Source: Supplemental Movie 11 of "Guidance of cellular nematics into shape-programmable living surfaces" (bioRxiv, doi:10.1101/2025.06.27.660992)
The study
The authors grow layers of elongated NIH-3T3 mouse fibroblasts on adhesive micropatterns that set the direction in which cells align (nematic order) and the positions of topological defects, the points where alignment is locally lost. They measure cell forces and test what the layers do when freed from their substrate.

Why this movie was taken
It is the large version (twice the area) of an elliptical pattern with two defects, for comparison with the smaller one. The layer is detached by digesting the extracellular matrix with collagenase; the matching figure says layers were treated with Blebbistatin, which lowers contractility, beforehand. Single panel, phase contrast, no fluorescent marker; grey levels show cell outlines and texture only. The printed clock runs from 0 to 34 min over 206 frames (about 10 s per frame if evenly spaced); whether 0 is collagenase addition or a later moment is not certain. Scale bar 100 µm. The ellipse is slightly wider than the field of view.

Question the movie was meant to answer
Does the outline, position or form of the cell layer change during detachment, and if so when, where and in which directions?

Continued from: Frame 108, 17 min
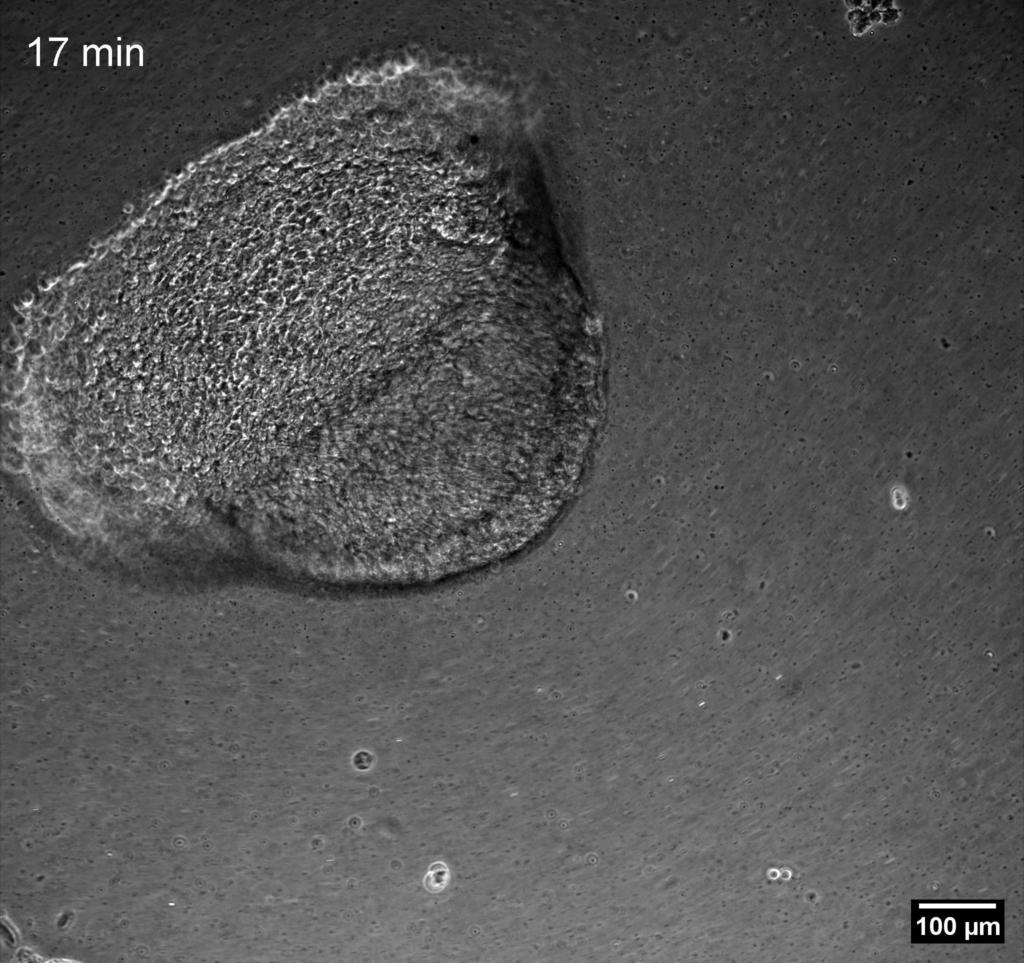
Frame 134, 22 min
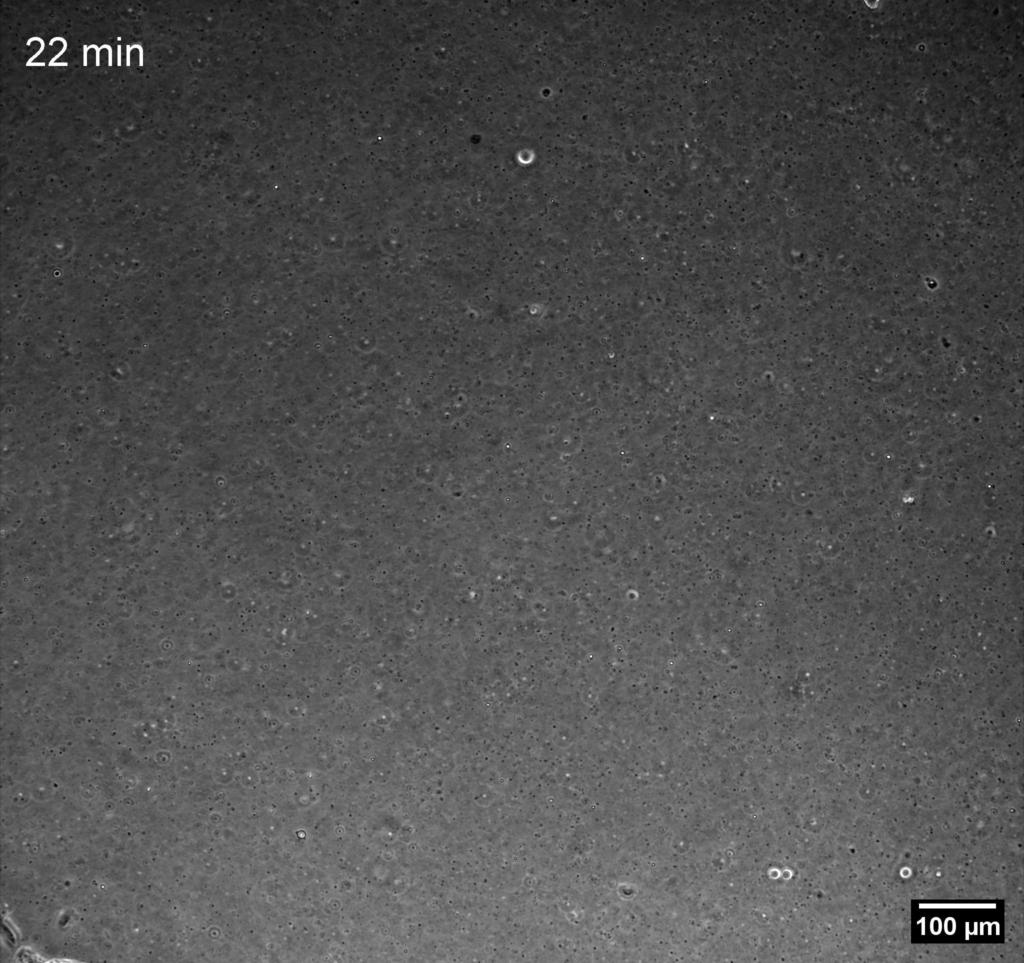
The fibroblast sheet loses its last hold on the substrate and is carried off whole. Until 18 min it keeps closing up beside the held flank, its outline sharpening into a triangle about 0.8 mm across with dark, steep walls along two sides. Then, between one image and the next, the hold fails: within about 10 s the sheet shifts by roughly 0.3 mm toward the side of its first-freed end and turns by about 35°. It continues the same way and has left the view about half a minute later, just before 19 min.

Fixed cells and substrate marks hold their places, so the stage did not move. Some 30 µm per second is far too fast for crawling, so medium flow probably swept the released tissue away. The triangle keeps its form on the way out, one long straight side, a blunt tip and two steep walls, so this shape belongs to the tissue itself and is not imposed by the tether; it fits a bowl-like sheet seen partly from the side.

The vacated area is bare apart from a few loose bodies, so cell-cell and retained matrix links outlasted the substrate anchorage. A clump at the edge of view also shifts and mostly disappears after 20 min, while a few isolated cells stay attached.

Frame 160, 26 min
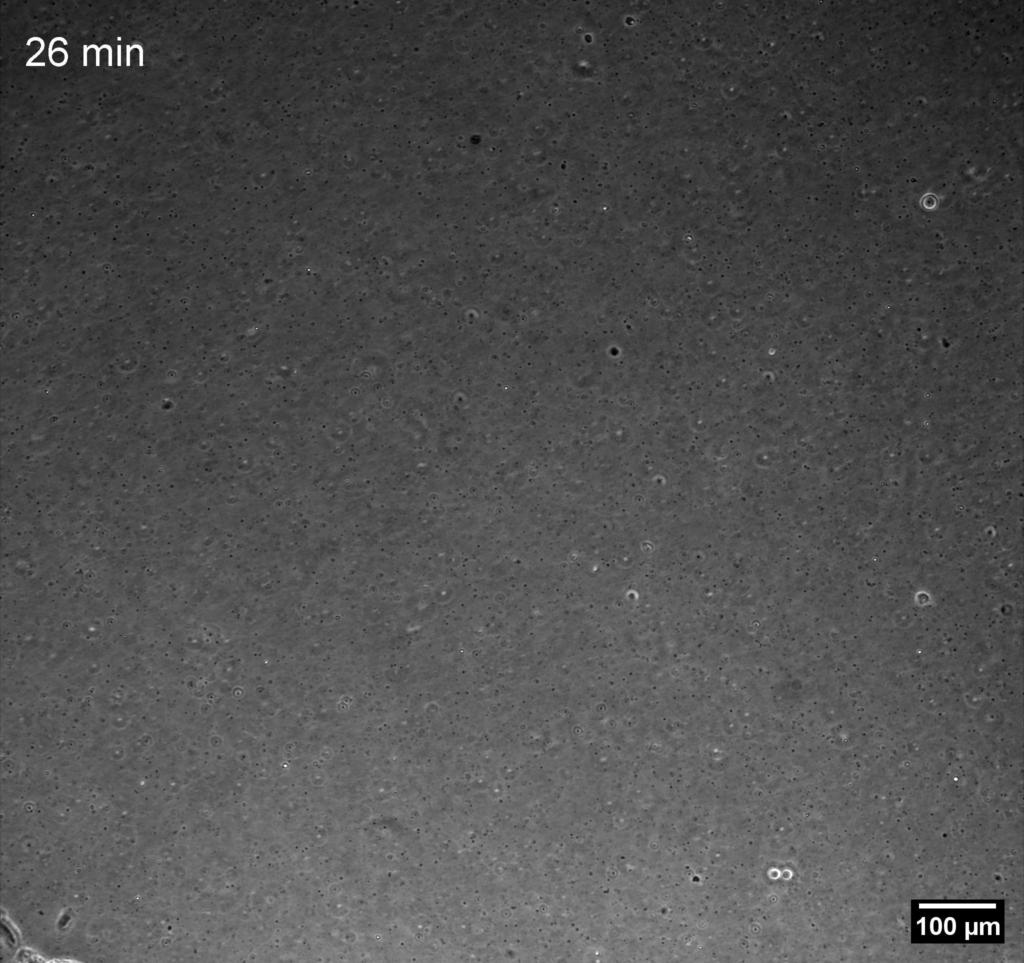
A piece of freed fibroblast tissue passes briefly at the edge of the field, while the former site of the sheet stays bare. A dark, defocused edge shows near the scale bar at about 22.5 min; about 20 s later, at 23 min, a corner at least 0.2 mm wide lies in view, packed with rounded cells, and by the next image it is gone. It enters on the side toward which the sheet left, so it is probably the same tissue, still cohesive and drifting nearby, although a sheet from a neighbouring pattern cannot be excluded. Aligned cells are no longer readable in the visible part. Coming and going within seconds, it is moved by the medium, not by crawling.

No visible patch of spread cells was left behind, which supports the view that cell-cell and retained matrix links outlasted anchorage to the substrate. Small remnants hold on unequally. The last piece of the clump at the edge of view slides and leaves within the first minute, probably through continuing matrix digestion or drag. A rounded pair and the cell group at the far corner keep their places, so some attachments still resist both. Loose bodies differ from frame to frame, showing that the medium still carries material past.

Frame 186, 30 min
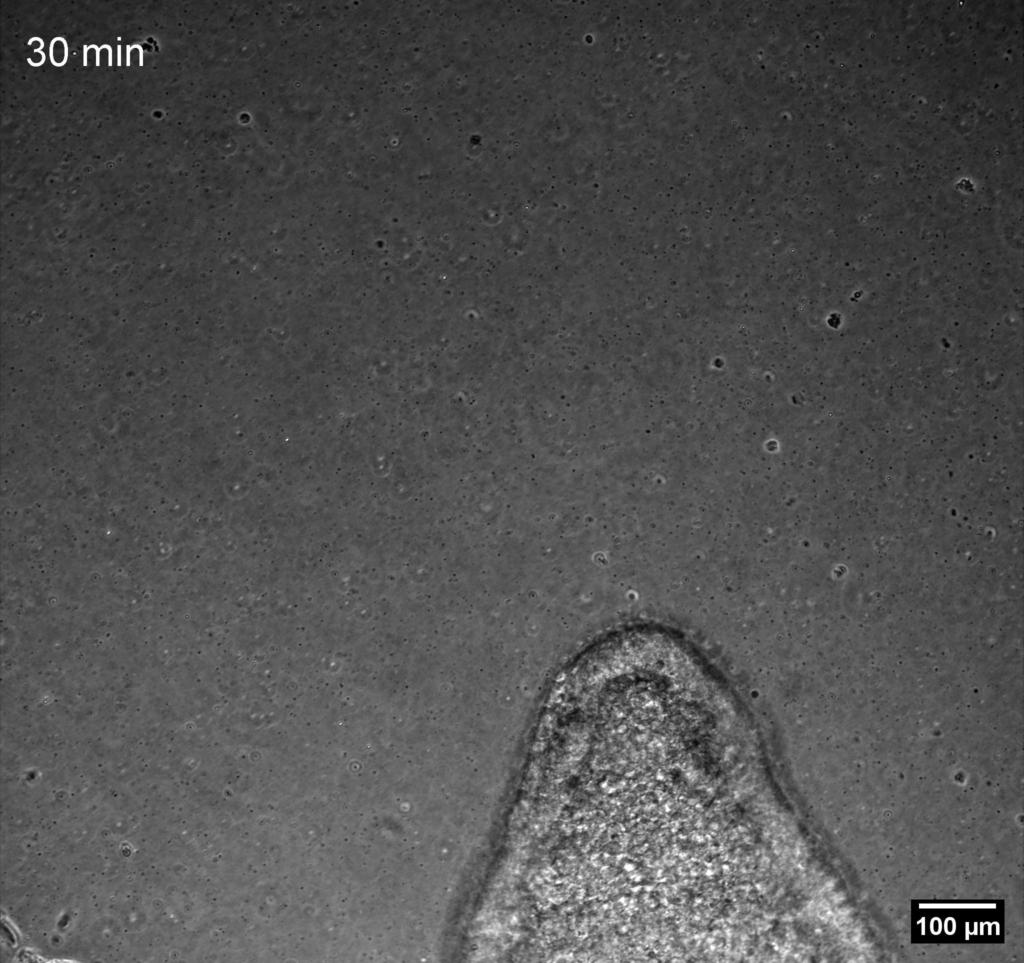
A freed fibroblast tissue, probably the departed sheet though possibly one from a neighbouring pattern, drifts into view at about 27 min and stays. It moves as a loose body: its blunt corner shifts toward one side, back and back again, with reversing rotation and a final jump of roughly 0.2 mm in under a minute. Fixed substrate marks hold still, so medium flow is the likely driver, not contraction or crawling.

The tissue is compact and cohesive, with a smooth, rounded triangular outline; two corners seen together at 27 min and again at about 29-30 min lie roughly 0.7 mm apart. Its angular form resembles the departing sheet, supporting the same identity. A band about 70 µm wide borders a granular interior where aligned cells are no longer readable, probably a curled or upright edge around rounded cells, as a bowl would show. The visible part keeps its form while it turns and shows no return toward the flat ellipse, so shape change has slowed greatly, though the hidden portion and tilt prevent measuring residual contraction.

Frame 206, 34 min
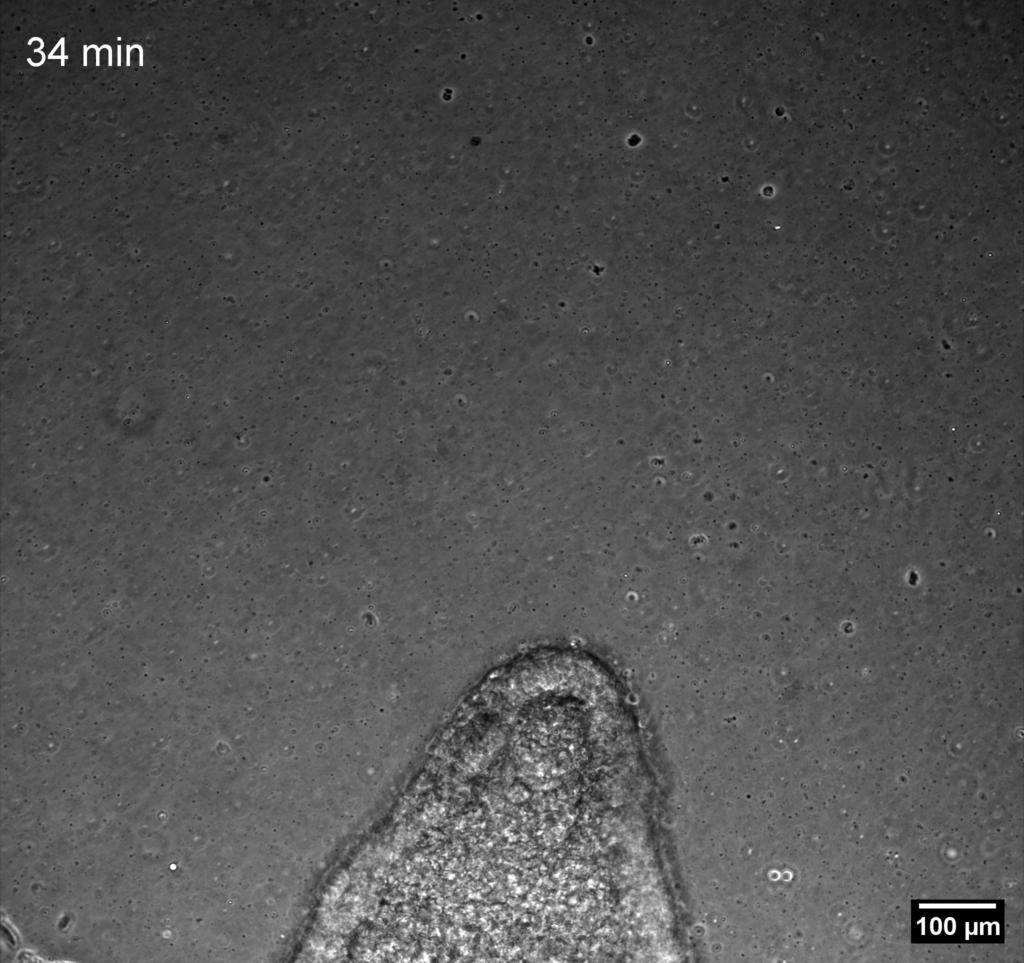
The freed fibroblast tissue has settled into a compact form that the medium now moves about without visibly reshaping. Its corner drifts to and fro by about 0.1 mm, sweeps some 0.3 mm one way in under a minute around 33 min, then reverses, rotating by 20-25° on the way. Such reversals point to sloshing medium, although a snag or tether outside the view could also limit its excursion. The tissue covers and uncovers a rounded pair of cells that stay attached, so here it probably floats above the substrate.

When a second corner reappears at 33 min, the two lie about 0.7 mm apart, as at 29-30 min. No further shortening of that side is resolved, and the curled-looking edge neither opens nor spreads. Retained tension has probably reached balance with the resistance of packed, rounded cells and folded tissue, with low myosin activity possibly contributing. The large contraction and folding thus belong to about 10-18 min, after a slow inward slide around the defects, with directions shaped by alignment and probably also by release order.

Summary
A sheet of aligned fibroblasts stores directional tension that matrix anchorage balances; collagenase probably removes that anchorage until the tension wins. The sheet kept the outline of an ellipse with two +1/2 defects for about 10 min, but its interior was not still. Cells around both defects slid 5-8 µm outward by about 1.5 min, reversed at 2 min, and by 9 min had moved 16-24 µm inward while the centre held. The slide sped up at one defect, and that end let go at 10-11 min, the other about a minute and a half later. The sheet shortened along its alignment axis to about 0.92 mm by 13 min, partly by folding. By 16 min the flanks had released too, leaving a projected outline of about 0.93 by 0.73 mm with a thick, probably upright rim and a large fold. Cells became shorter and rounder in outline, and by 17 min the defects could no longer be followed. From 16 to 18 min the sheet bent and swung about one held flank into a steep-walled triangle, a shape that fits a partly tilted bowl. At 18 min the hold failed and the medium probably carried it off intact. A tissue corner passed at 23 min, and a compact, rounded-triangular tissue, probably the same sheet, drifted in view from 27 to 34 min without resolved further contraction. Residual myosin activity and elastic recoil remain alternative drivers.

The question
Yes: position, outline and form all change. The movie answers this mostly. Up to 9 min the outline is nearly stationary, but tissue around the defects already converges along the long axis. Frames at 12-13 min show both ends moving inward while width barely changes, so the outline inverts. The 16 min frame shows contraction across the sheet as well, with a fold at the first-freed end and a raised-looking rim. The 17-18 min frames mix bending with swinging, and at 18 min the sheet moves off bodily without losing its shape. The cropped ends hide the full initial length, phase contrast gives no height, and the final tissue is only partly seen, without certain identity.

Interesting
1. Motion starts at the defects and ends release before flanks. Uneven digestion could do this, but other movies of the study argue for alignment. The smaller sheet also shortens to about 0.7 of its length before its width changes, whereas a sheet with defects rotated by 90°, its cells lying across the ellipse, shrinks in both directions from the start, slightly more along the short axis. The authors' simulation of the large pattern likewise shortens along the long axis first. Release order and alignment are thus linked, though traction maps before release and imaged integrins and matrix would be needed to separate them.

2. The cells around the defects reverse direction. Flow toward the tail of a +1/2 defect is the contractile direction in other cell sheets (PMC10019763), so inward motion fits residual contraction winning as matrix is cut. The earlier outward motion fits a fall in myosin pull, as reported for the study's unconfined layers relaxing after Blebbistatin, but drug timing is not known here. Repeats with washout, and Blebbistatin without collagenase on this pattern, would test this.

3. The sheet stays whole while losing anchorage. An unconfined layer in the same study, under high tension, tears into holes within minutes of collagenase, while a Blebbistatin-treated one lifts off without tearing in view. Lower tension, and not only strong cell-cell or matrix links, therefore probably preserves cohesion. A few isolated cells outlast the sheet on the substrate and may feel less drag. Graded Blebbistatin, N-cadherin knockdown and staining for collagen and fibronectin would help. One end folds much more than the other; confocal stacks with local laser release could show which small asymmetry decides this.

